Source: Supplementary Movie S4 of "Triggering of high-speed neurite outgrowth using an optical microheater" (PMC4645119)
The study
The authors focus a 1,455-nm infrared laser, which water absorbs strongly, near cultured rat hippocampal neurons to warm a small area quickly, and test how neurites respond and what role calcium, microtubules, actin and motor proteins play.

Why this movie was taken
It is the injury test. Part of a neurite had been removed with a glass capillary tube, and local heating was later applied for 60 s. Single panel, apparently unstained transmitted light, with no fluorescent marker. An open circle, when shown, marks the heat source. Base temperature 36 °C, laser power 11 mW (in similar experiments in the paper, about 5 °C of warming at the cell). Scale bar 10 µm. The printed clock reads 0.0 s in the first frame and 207 s in the last. When the laser goes on and off on this clock is not stated, nor is whether the injury itself is included. The culture age is not given for this cell; most cells were used 12–24 h after plating.

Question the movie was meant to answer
How does a previously injured neurite behave before, during and after brief local heating?

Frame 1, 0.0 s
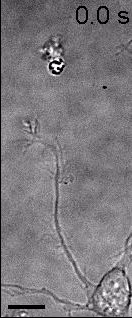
This young hippocampal neuron keeps its neurites extended by balancing forces. Microtubules along the shaft resist compression and carry motor-driven transport from the soma, while actin at the tip builds filopodia and lamellipodia that grip the substrate and, with myosin, pull. After part of a neurite is cut away, calcium typically enters, the membrane must reseal, and microtubules near the cut may depolymerise. In other neurons, regrowth requires the stump to rebuild a growth cone, often over minutes to hours. Local warming could act on several of these steps at once, by speeding polymerisation and motors or altering calcium, so the experiment asks whether an injured neurite still extends when heated.

No heat-source circle is shown, so this is probably the pre-heating state, and nothing in the frame marks a cut. The soma is phase-dense at its edge, with a granular interior, and remains attached, and a smooth, unbeaded shaft of about 40 µm leaves it. The shaft then bends and ends in a splayed tip with several fine processes, which fits a working growth cone better than a stump, although one still frame cannot exclude an older injury. Short side processes lie just behind the bend, and a small granular body sits against the shaft there. The cell's other neurites appear intact. The refractile, granular bodies beyond the tip are probably a dead cell or debris, and nothing visible connects them to the neurite.

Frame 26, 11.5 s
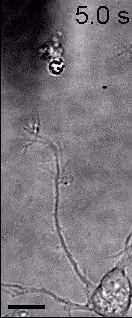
The neurite is still in its resting state: over these 5 s on the printed clock its shaft keeps its length, path and even calibre, and the soma does not change shape. The fine processes at the tip shift their angles slightly, probably filopodia flexing as actin turns over and myosin pulls at their bases. They do not advance as a group, so the tip is motile without net outgrowth, which is normal over so short a time.

A broad, out-of-focus shadow deepens from about 3.4 s beyond the tip and over the debris. This is probably the glass capillary coming down through the medium, not a cell response or heating. If so, the neurite has not yet been cut and its splayed tip is its original growth cone. The neurite shows no beading, recoil or retraction, so nothing yet suggests membrane damage or calcium entry.

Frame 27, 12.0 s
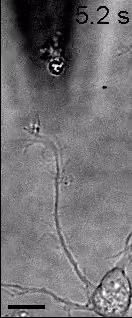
The neurite has not yet responded, and it remains attached and intact as the probable capillary approaches. The shadow has narrowed within 0.2 s on the printed clock into a tapered shape pointing toward the neurite's tip, which supports the earlier reading that the injury is still to come. The debris beneath it keeps its position, so the glass is probably still above the substrate and has not swept across it.

The shaft keeps its path and calibre, its junction with the soma holds, and no beading or recoil appears. The fine tip processes and the side protrusion look softer and slightly different in outline. Actin turnover could remodel little in 0.2 s, so this is more likely passive bending in fluid pushed by the capillary, or a small focus shift, than growth or collapse. The neurite therefore still seems to be under its resting tension, held by its adhesions, with no visible sign of membrane rupture; calcium cannot be judged without an indicator.

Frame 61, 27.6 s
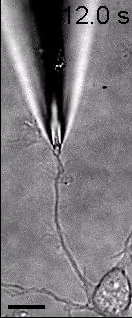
The neurite is now under direct mechanical load, and its distal shaft has gone slack. The capillary comes into focus over the bend near the growth cone by about 8.6–9.8 s on the printed clock. This confirms that the injury is part of the movie. The shaft stays nearly straight at first, then between 10.8 and 12.0 s the last few micrometres below the glass fall into a wavy, partly doubled kink. That is too fast for growth. The glass mouth steps about 1 µm back from the soma at the same moment, so the kink is probably not pushed in from the tip; more likely the distal neurite has lost some adhesion or been lifted, and its microtubule bundle bends freely once tension is gone.

The glass covers part of the refractile cluster beside the bend, and irregular material appears in the capillary mouth, perhaps neurite being drawn in, though glass refraction could mimic this. Fine processes remain beside the glass, so severing is not established. The proximal shaft and soma hold their shape without beading, probably because adhesions along the shaft confine the strain.

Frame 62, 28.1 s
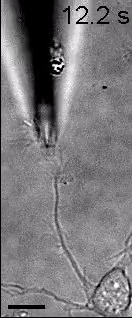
The distal neurite is probably being lifted off the substrate, while the proximal shaft stays anchored. Within 0.2 s on the printed clock the capillary shifts sideways and out of focus, and the slack, wavy segment at its mouth, some 6–7 µm long, blurs away with it. The shaft fades out next to the small granular body, with only faint, smeared outlines between it and the glass. This is far too fast for microtubule depolymerisation or active retraction, so the glass is doing the work. Because mouth and segment blur together, a strand carried above the focal plane explains the gap at least as well as a break.

The remaining shaft keeps its path and calibre and does not spring back, so it has either not been cut or stored little tension behind its adhesions. Fine processes of the growth cone also stay put beside the glass. No swelling or beading is visible; calcium entry cannot be judged without an indicator.

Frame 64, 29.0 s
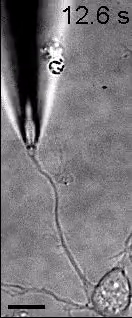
The neurite is still continuous and is being towed by its distal end. By 12.4 s on the printed clock an unbroken process runs from the shaft to the capillary mouth. It follows the glass about 2 µm sideways by 12.6 s, which shows a real mechanical hold, probably by suction.

The fine processes of the growth cone go out of view as the glass moves over them, so their fate cannot be judged here; they may simply be hidden. The free segment, about 10 µm long, pivots near the small granular body, which stays put; adhesions from there back probably anchor the shaft. The segment is gently S-curved rather than taut, so its microtubule and actin-spectrin skeleton is bending more than stretching. No beading appears, and the soma is unchanged.

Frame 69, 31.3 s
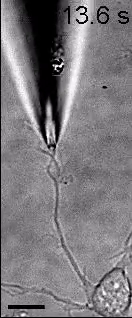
The neurite is still held at the capillary, but its distal part is no longer one smooth segment. It keeps its gentle S-curve almost unchanged until 13.4 s on the printed clock. By 13.6 s the mouth has swung about 6 µm back toward the shaft's axis, and two thin processes now cross beside the granular body: the shaft, bent back into a hook, and a second strand running down from the mouth. Their crossing outlines a small loop. The neurite has therefore probably begun to split or peel into two strands, though a single folded segment would look similar in one frame. In fibroblasts, microtubules break at bend radii averaging about 0.7 µm [PMC9719553]; the hook here is somewhat wider, so internal breakage is possible but cannot be seen.

Fine processes of the growth cone remain on the substrate on the far side of the mouth, so it was not fully drawn into the glass. The shaft behind the hook keeps its path without beading, so its adhesions still shield the soma from strain.

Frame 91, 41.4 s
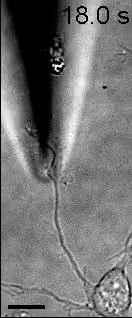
The distal neurite is coming apart into a part that stays on the substrate and a strand held by the glass. As the capillary withdraws about 11 µm between 13.6 and 16.6 s on the printed clock, the hooked continuation of the shaft stays beside the granular body, while the thinner strand straightens toward the mouth and fades near its base. The two do not pull on each other visibly: the hook keeps its shape as the strand is drawn away.

The strand could be a peeled branch or a stretched piece of torn neurite, perhaps reduced to a membrane tether where it fades. Fine processes remain beyond the hook with no visible link to it, so they are probably growth-cone remnants still stuck down. From 16.8 s the glass lifts out of focus with the strand, then by 17.6 s comes back down over the hook and the remnants, leaving complete severing unconfirmed. The shaft behind keeps its path without beading or recoil, so its adhesions still hold.

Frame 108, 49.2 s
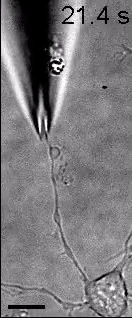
The capillary now holds the neurite firmly and pulls, and the strain passes the shaft's adhesions and reaches the soma. The mouth comes into focus on the neurite's end at 19.6 s on the printed clock. From then the soma becomes angular and is drawn toward the shaft, by about 1 µm at 21.2 s.

The mid-shaft widens from 20.2 s, and by 20.4–20.8 s carries a spindle-shaped swelling about twice the resting width. Membrane tension may squeeze cytoplasm into it, or calcium entry may disrupt the cytoskeleton; in cultured neurons mechanical force can raise such varicosities within 5 s [PMC8785443]. Fine side spikes there could be strained adhesion sites.

As the glass withdraws about 9 µm between 21.0 and 21.4 s, it uncovers the distal end, which had probably been drawn inside it, because the swelling behind shifts by only about half a micrometre. A round, ring-like body about 3 µm across sits near that end, perhaps a looped strand or detached membrane. Granular fragments remain beside the shaft, probably torn adhesions or neurite debris. The end still touches the mouth, so severing is incomplete.

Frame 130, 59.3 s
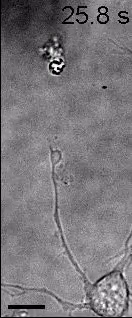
The neurite is now severed from the capillary and begins life as an injured stump. By 21.6 s on the printed clock clear medium separates its end from the mouth, and the glass leaves without drawing the shaft along. The injury is probably complete, though no heating circle is shown.

The stump does not collapse: its end slips back only about 1 µm, so remaining adhesions and its microtubule core probably still support it. The soma gives back little of the roughly 1 µm it was drawn toward the shaft, while a paler, tapered neck reappears at the shaft's base. This partial, slow recovery fits a viscoelastic actin cortex after the pull more than an elastic snap-back.

The mid-shaft swelling lengthens and slims but stays wider than the shaft was before. Fast, partly reversible varicosities follow mechanical stress in other hippocampal neurons, with half recovery taking 20 min or more, and calcium influx is implicated there [PMC8785443]; shape alone therefore cannot separate a squeezed bolus from a calcium effect. The ring-like terminal body persists, and could be a resealing bleb or coiled strand. Resealing cannot be seen directly, but the absence of spreading beading or soma swelling argues against a large, uncontrolled leak so far.

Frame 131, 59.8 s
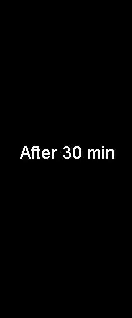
The injured neuron is now out of sight: a title card reading "After 30 min" skips the recovery period, so nothing can be said yet about what the stump did. As the printed clock ends at only 207 s, it must pause or restart across this gap.

In the last view, at 25.8 s, the stump was still attached to the substrate. The round body at its end had a thin dark rim and an interior like the background, which leans towards a looped-back strand rather than a cytoplasm-filled bleb.

In other neurons, 30 min is long enough for the membrane to reseal, calcium to return towards baseline, and microtubules and actin to begin reorganising at the cut end, sometimes into a new growth cone. The wait therefore probably separates acute damage from the later heating. If the stump reappears stalled or shortened, later extension would be easier to credit to heat; if it is already growing, spontaneous regeneration will be a competing explanation.

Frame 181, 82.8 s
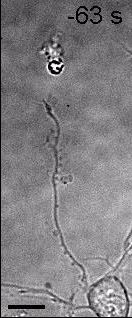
The injured neurite has survived the 30 min gap and has regrown, ending in a narrow, tapered tip that is probably a small new growth cone. The clock has restarted at −63 s, probably counting down to heating, and no heat-source circle is shown, so anything achieved so far owes nothing to the laser.

The tip lies about 14 µm along the shaft beyond where the stump ended. The debris and the granular body beside the shaft have kept their places, so framing does not explain the gain, and the shaft below the cut runs as before, so lasting stretch is unlikely. Over 30 min this is about 0.5 µm/min, close to the roughly 20 µm/h reported for rat hippocampal axons in growth periods [PMC4061854]. The new part heads more toward the debris than the lost growth cone did.

The shaft is continuous and thin, without heavy beading, and the soma is again rounded and granular. Membrane resealing and calcium recovery were therefore probably adequate. The ring-like terminal body is no longer recognisable. The end carries a slim thickening, about 3–4 µm long, with fine processes at its point, which fits a growth cone better than a swollen retraction bulb. A side protrusion sits at a node near the former cut end. The next minute should show whether the tip is still advancing.

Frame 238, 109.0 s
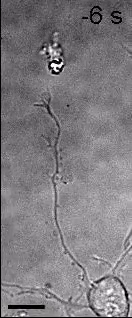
The injured neurite has rebuilt a working growth cone, but it is not extending in the minute before the clock reaches zero. Its tip repeatedly opens into a fan of fine processes and narrows again: forked at −53 s, compact at −44 s, drawn into one refractile, probably lifted, process from −38 to −32 s, splayed at −25 s, narrow at −15 s and splayed again at −6 s. This supports my growth-cone reading and argues against an inert retraction bulb. Actin probably polymerises and is pulled back in cycles, without lasting adhesion or microtubule entry to turn protrusion into shaft. The point where the fan meets the shaft stays within about 1 µm, so this is motility without clear net growth.

The soma is active too. A thin side process near the neighbouring neurite's base remodels rather than growing steadily: its roughly 6-µm arm toward the injured neurite fades by about −25 s, an upright spur appears beside it, and by −6 s a similar arm with a refractile end is back. A refractile fold, probably a membrane ruffle, also rises where the injured neurite leaves the soma from about −33 s and subsides by −11 s.

With no heat-source circle shown, this is the stalled baseline: sustained advance after zero would be easier to credit to heat.

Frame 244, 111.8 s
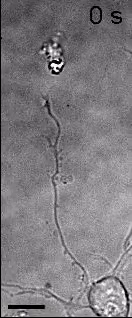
The injured neurite reaches zero, probably the start of heating, still stalled, with its growth cone in another narrowing phase. The fan that was splayed at −6 s draws together between about −4 and −2 s and is compact at 0 s, while the point where it joins the shaft barely moves. This fits actin retrograde flow and myosin withdrawing filopodia faster than adhesions can stabilise them. A small refractile patch on the cone's side from −2 s suggests one process has folded or lifted off the substrate rather than fully retracted.

The side process by the neighbouring neurite's base still reaches about 5–6 µm. Its thick, refractile end thins into a curved filament by −2 s, probably a ruffle settling or flattening.

No heat-source circle is shown, so none of this can be credited to heat. Because the cone is cycling, one re-opening after zero would not prove a response; the shaft itself must lengthen.

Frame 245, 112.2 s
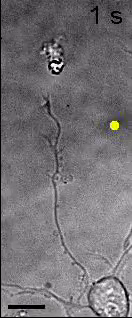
Local heating has now begun, and the injured neurite has not yet visibly extended. The heat-source marker appears by 1 s, confirming that zero on this clock is heating onset. The source lies about 15 µm to the side of the distal shaft, 20 µm from the growth cone and 45 µm from the soma, so the distal neurite should warm more than the cell body. In water, such small volumes usually approach a steady temperature within about a second. Faster tubulin and actin assembly and faster motor stepping could therefore begin almost at once, but turning them into new shaft should take longer.

The tip's fine processes look slightly more open, and a lateral protrusion and a mid-shaft body look sharper. This matches the cone's earlier cycling, or a small focus change from warming. The shaft keeps its path without beading or recoil, so there is no sign of acute heat damage. A bend toward the source would suggest guidance by the gradient, whereas advance along the existing axis would fit general acceleration of growth.

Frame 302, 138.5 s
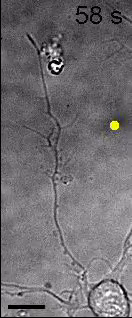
Local heating has released the stalled neurite into rapid outgrowth. Its leading filament gains about 5 µm by 11 s, pauses until about 18 s, then reaches some 18 µm by 36 s and peaks near 20 µm at 49 s. It then shortens, leaving about 17 µm net at 58 s, against almost no gain in the preceding minute. The old bend stays put, so growth is distal rather than shaft stretching.

The average, near 0.3 µm/s, compares with roughly 20 µm/h (0.006 µm/s) for growing rat hippocampal axons [PMC4061854] and matches neuronal microtubule polymerisation at 12–18 µm/min [PMC9635824]. The filament's early 0.5 µm/s is faster, so actin protrusion or sliding probably contributes; none can be distinguished here. A dense thickening follows more steadily, past the debris by 40 s. From 50 to 57 s the new shaft bows nearly 2 µm sideways and straightens again, so it is only loosely attached and probably briefly compressed.

A lateral filament also springs from the old cone site and is gone by about 40 s, the protrusion near the former cut end lengthens, and a side process appears at the bend, so activation is not confined to the tip. The main tip veers slightly away from the source, which argues against attraction to heat; other axons turn away from warmth [PMC4962095]. Near the soma, the side process arches to the injured neurite's base by 16–20 s, probably making contact.

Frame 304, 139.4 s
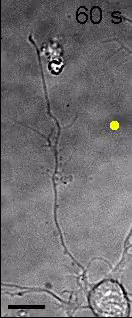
The injured neurite reaches the end of the planned 60 s of heating with its new length almost intact, but its leading end is no longer advancing. The shaft built during heating keeps its path past the old bend and the debris. The last 5–6 µm beyond it changes from a straight rod at 58 s to a slightly kinked process with a thicker, knob-like end at 60 s. It swings about 1 µm toward the shaft's axis and ends up to 1 µm shorter. Actin retrograde flow and myosin may be pulling the leading process back, or its end may have lifted or folded where adhesion is weak; the two look alike here.

The heat-source marker is still present, so this pause began before any visible laser shut-off and cannot be blamed on cooling. The arched process near the soma persists, favouring a lasting contact. What follows will test whether the new shaft is stabilised, probably by microtubules, or needs continued warmth.

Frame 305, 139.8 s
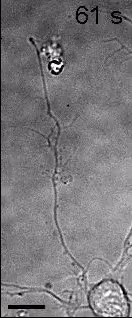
Local heating has ended, and the regrown neurite keeps its new shaft through the first second of cooling. The heat-source marker is gone by 61 s, and the process still runs unbroken past the old bend and the debris, without beading or breakage. In water, so small a heated volume should cool within about a second, so the shaft does not collapse the moment warmth is withdrawn. A second is too short, though, to tell whether its microtubules are stable.

The knob-like end sits slightly under 1 µm further back and remains folded. This continues the pull-back that began before shut-off, so it probably reflects actin retrograde flow and weak tip adhesion rather than cooling alone. The side process at the bend looks straighter and the opposite lateral protrusion fainter at its far end, but fine processes elsewhere also change in sharpness, so a focus shift on cooling could mimic retraction. The arched process near the soma remains in place.

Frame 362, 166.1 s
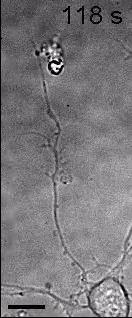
Without heat, the regrown neurite stops extending and partly retracts, then holds. Its dark, knob-like end slips back about 4.5 µm, fastest at 76–82 s and complete by about 88 s, then creeps less than 1 µm forward by 118 s. Roughly 12 µm of the heat-driven gain therefore remains, but a held length is not proof of stabilised microtubules. A faint filament persists from the knob toward the former tip, most likely a retraction fibre.

A second dense bead leaves the distal shaft near shut-off and travels toward the soma, about 8 µm between 66 and 118 s. At about 0.16 µm/s it is slower than fast axonal transport (70–280 µm/min) and much faster than the microtubule array's own backward flow in neurites (about 0.5 µm/min) [PMC9635824], so it could be membrane or cytoplasm draining from the withdrawn end.

The side process at the bend disappears, a small bulge forms at the kink where the cone sat before heating, and the protrusion near the former cut end persists. Near the soma, the arch kinks from about 71 s, and by 86–93 s a lower bridge meets the injured neurite's base, with a free spur on top, so that contact is remodelling. Advance does not resume, consistent with rapid growth needing warmth, although it stalled before shut-off.

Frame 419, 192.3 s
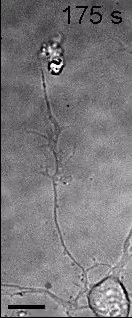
Without heat, the regrown neurite is retracting again, so its remaining gain had not been stabilised. The dark terminal knob barely moves until about 127 s, slips back some 3 µm by 147 s, then stretches out and drops another 3–4 µm between 154 and 163 s. By 175 s its dense part lies only about 5 µm beyond the pre-heating cone, with a thin tapered continuation that brings the total gain to roughly 8 µm. This fits actomyosin pulling in a weakly attached front. Distal microtubules may also be shortening or sliding back, but cannot be seen.

The second bead keeps moving toward the soma, at about 0.1 µm/s, and halts by about 174 s at the kink where the cone sat before heating. Shaft material is therefore collecting there, perhaps because adhesion or calibre changes at that point.

Protrusion meanwhile becomes prominent 6–10 µm closer to the soma, along the curved shaft and the node near the former cut end. By 175 s fine processes spread from both sides there, with a filmy widening between them, probably renewed actin-based activity, perhaps fed by returning material. The older lateral protrusion shortens. Near the soma, the bridge persists as a smooth arch while its free spur forms a bead and shortens, so this contact now looks steadier.

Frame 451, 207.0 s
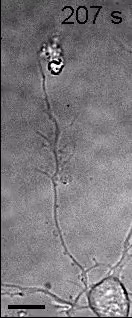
Without heat, the injured neurite stops retracting and puts its motility into side protrusions rather than forward growth. From 175 to 207 s its thin end stays beside the debris, with no clear net movement, so roughly the last 8 µm of heat-driven gain persists, and the returned bead stays parked at the former cone site. The distal shaft becomes finely kinked from about 202 s, probably because tension falls and its microtubule bundle buckles slightly; there is no break.

Along the curved shaft, the filmy widening gives way to short, separate spikes. The older lateral protrusion shortens to about 5 µm, while a process at the lower node, beside the granular body, is present by 191 s and lengthens by 205–207 s. Actin is therefore probably still cycling there without microtubules consolidating a branch.

Near the soma, the bridge and its spur persist, and a refractile fold, probably a ruffle, appears by 202 s on the neurite that leaves the soma next to the injured one, on the side away from the bridge.

This cell thus survived injury and extended rapidly during heating, kept part of the gain afterward, but did not sustain outgrowth. One movie without an unheated control cannot establish the mechanism.

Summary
A young hippocampal neuron extends a neurite by coupling microtubule support and transport to actin-driven protrusion, adhesion and traction at the growth cone. At first the shaft is intact and its tip motile. From about 8.6 s a glass capillary grips, tows and splits the distal neurite, and from 19.6 s its pull deforms the soma and raises a swelling in the shaft. By 21.6 s the glass has let go, and the stump relaxes without collapsing.

After a 30 min gap the clock restarts at −63 s. The neurite has regrown about 14 µm beyond the cut and carries a growth cone, which cycles between splayed and narrow without clear net advance. During heating (0–60 s) its leading filament gains about 18 µm by 36 s, peaks at 49 s, and leaves 17 µm net at 58 s, while lateral processes also lengthen; its end falters just before shut-off. It then retracts about 4.5 µm by 88 s, holds, and retracts again from 127 to 175 s, while a dense bead travels back along the shaft to the former cone site. From 175 to 207 s its tip holds, keeping roughly 8 µm of gain, while side protrusions continue nearer the soma.

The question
The movie answers the question partly. How this neurite behaves is clear: it regrows slowly after injury, is motile but stalled just before heating (−63 to 0 s), grows rapidly during most of it, and retracts partway afterward (61 to 207 s). The onset within seconds of heating, after a stalled minute, supports heat as the trigger, and shows that injury had not abolished the ability to respond. This is one cell, however, with no unheated control and no repeated heating. Other movies of the series help: in one uninjured cell, fluid flow alone barely extended neurites whereas heating did, and in others heated outgrowth also partly withdrew after shut-off. The tip had rebuilt before the laser came on, so heat did not start its recovery. Calcium, microtubules, actin and motors cannot be separated without labels or inhibitors.

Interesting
First, the neurite regrew about 14 µm before any heating, in a new direction, at an ordinary axonal pace (about 0.5 µm/min), then grew some 40 times faster when warmed. Fixed landmarks make me confident of the regrowth. Imaging through the 30 min gap, with unheated injured cells, would show whether it had truly stalled or was between bursts.

Second, the heat-driven shaft bows sideways while growing, its front falters before shut-off, and it withdraws in two steps as a bead drains back at 0.1–0.16 µm/s. Weak adhesion and microtubule support that ends short of the tip may leave a front that actomyosin can pull back. I am confident of the movements, less so of this cause. Labelled tubulin, actin and membrane, longer heating and myosin II inhibition would test it.

Third, the most lasting side protrusions arise not at the pre-heating cone but 6–10 µm behind it, at and around a node close to the former cut end. Residual adhesions or a local cytoskeletal change left by the injury could mark it for branching. I am fairly sure of the place and unsure of the cause. Labelled adhesions and actin, with unheated controls and cells followed for hours, would show whether branches form.

